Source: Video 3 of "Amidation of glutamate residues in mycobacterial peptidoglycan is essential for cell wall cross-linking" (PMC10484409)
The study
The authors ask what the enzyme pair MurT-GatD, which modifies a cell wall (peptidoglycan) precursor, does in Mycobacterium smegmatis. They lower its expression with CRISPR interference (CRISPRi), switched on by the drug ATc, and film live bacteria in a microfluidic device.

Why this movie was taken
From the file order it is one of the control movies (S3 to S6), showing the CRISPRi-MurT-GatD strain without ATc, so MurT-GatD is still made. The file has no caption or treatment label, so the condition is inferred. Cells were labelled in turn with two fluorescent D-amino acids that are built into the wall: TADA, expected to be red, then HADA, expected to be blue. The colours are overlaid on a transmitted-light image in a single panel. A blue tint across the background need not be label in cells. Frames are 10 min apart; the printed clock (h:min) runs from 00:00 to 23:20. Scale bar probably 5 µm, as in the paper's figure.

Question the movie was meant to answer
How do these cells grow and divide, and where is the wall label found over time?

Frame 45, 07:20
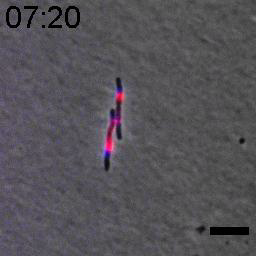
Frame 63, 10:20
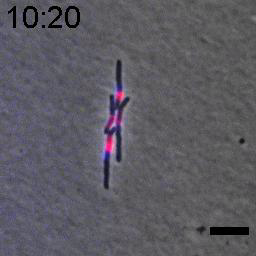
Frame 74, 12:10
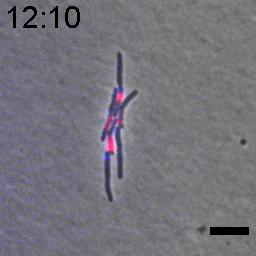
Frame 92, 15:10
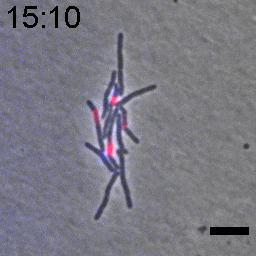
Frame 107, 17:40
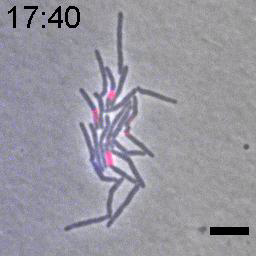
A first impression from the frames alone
A division falls on the seam between walls made in the two dye pulses. Frames: the sideways break by 11:40-11:50 lies at the TADA/HADA boundary, so one daughter takes the TADA cap and the other the HADA zone. That seam was close to the growing pole at about 02:30-02:50, roughly nine hours earlier. Established knowledge: atomic force microscopy work has linked mycobacterial division sites to surface wave troughs that form near poles and are inherited. Inference: a feature laid down at the pole, perhaps even by the medium switch, could later mark a septum. Simple midcell placement after continued tip growth is the leading alternative, and this is one clear event.

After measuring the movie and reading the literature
Split at dye seam: real, special meaning unproven
One bacterium really does split where its red-labelled wall meets its blue-labelled wall, but only four of eight comparable cells do so, and so few cells cannot separate a special role for that seam from ordinary division near the cell's middle.

The tests that would settle the claim come first. A dye-switch effect needs changed pulse times or unpulsed cells; a trough needs surface topography; septum timing needs an FtsZ marker. None can be run on these movies. The one runnable test, seam against near-midcell placement, is inconclusive.

Mycobacteria extend at their tips, so wall made at a pole is left behind and comes to lie nearer midcell. A later septum must often cut once-polar wall. The question is whether it prefers the boundary between two dye pulses.

The event is real. In S3 the lower outer cell breaks in frames 71-72 at the red/blue edge. That edge is fixed from the end of labelling and began at the tip. The septum is 0.12 um from the red edge, below the resolution of the video.

It repeats, but is no rule. Of eight outer labelled cells in the four control movies, four divide within 0.4 um of the seam (S3 lower, S4 long, both in S6). Four do not: S4 short 0.8 um tipward, S5 long 0.75 um inside the red cap, S5 short 1.8 um tipward, and S3 upper about 1.2 um tipward by eye. One depleted cell in S7 folds at the seam, unmeasured.

For geometry: septa of seven measured cells sit at 0.46 +/- 0.05 of length, and the seam is at 0.39-0.47 in five of seven. Placement at that fraction predicts 2.0 hits within 3 px; four were seen, P=0.09. RMS distance is 5.0 px to the leave-one-out mean position against 6.3 px to the seam.

Against geometry alone: that advantage comes from one cell. Without S5 short the seam is closer (3.7 against 4.6 px). The median offset is 2.3 px to the seam, 4.9 px to the mean position and 3.9 px to half-length. A strict half-length null gives P=0.018, though the septa are not centred there. Hand-placement error of 2 px changes the hits to 1-4 of 7.

The paper confirms the control condition; its text passages, Figure 3 and Supplementary Figures S3-S4 contain no septum-to-seam comparison. Accurate midcell placement with unequal tip growth is published (PMC3438161), as is a near-pole surface feature carried to midcell to mark the septum (as summarised in PMC5596344).

Verdict: the division at the seam is confirmed; its cause is untested. Ordinary near-midcell division is favoured on prior knowledge and because half the cells divide elsewhere. A weak seam bias is neither shown nor excluded.

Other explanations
1. Inherited surface trough near the pole that later marks the septum (published in M. smegmatis, summarised in PMC5596344). For: this septum-site wall lay at the tip about nine hours earlier. Untested: no topography here; a dye seam is a time mark, not a trough. It is compatible with midcell placement. About 15% as the cause of the seam hits.
2. Medium or dye switch leaves a mark that recruits the septum. For: 4 of 8 hits, median offset 2.3 px, the S7 fold. Against: 4 of 8 septa miss by 0.75-1.8 um, on both sides, so the seam is neither needed nor sufficient. About 8%. The deciding test, changing the pulse times or omitting the pulses, cannot be run on these files.
3. Mechanical kink or image artefact. Against: daughters separate and grow dark ends at the break. About 2%.
4. The septum itself creates the colour edge. Against: the edge exists by frames 18-26. About 2%.
The remaining few percent is unassigned.

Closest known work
PMC5596344 (opened, passages), nearest: it summarises Eskandarian and colleagues: progeny inherit a wave trough near the old pole, elongation moves it to midcell, and FtsZ and septum form there. Same idea as the reader's inference; it uses topography, not dye seams.
PMC3438161 (opened, passages): septum placed accurately at midcell in M. smegmatis, unequal daughters from unequal tip growth. Same geometry as the best explanation; no dye seam.
PMC6978421 (opened, passages): troughs and labelled wall as fixed marks, and modelled wall age; no septa at pulse boundaries in the passages read.
The Eskandarian paper itself was not returned by search and was not opened. Left as new: only the count of septa at a two-dye seam, 4 of 8, which shows no proven preference.

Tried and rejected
First impression that the S3 division was strongly off-centre (about 0.28) missed the red daughter's unlabelled arm; with it the value is 0.41. My first draft said midcell predicts septa better than the seam; leave-one-out, medians and removal of one cell show that this is not robust. S3 upper was left out of the numerical test because a neighbour overlies it until about frame 86. S7 was not measured.

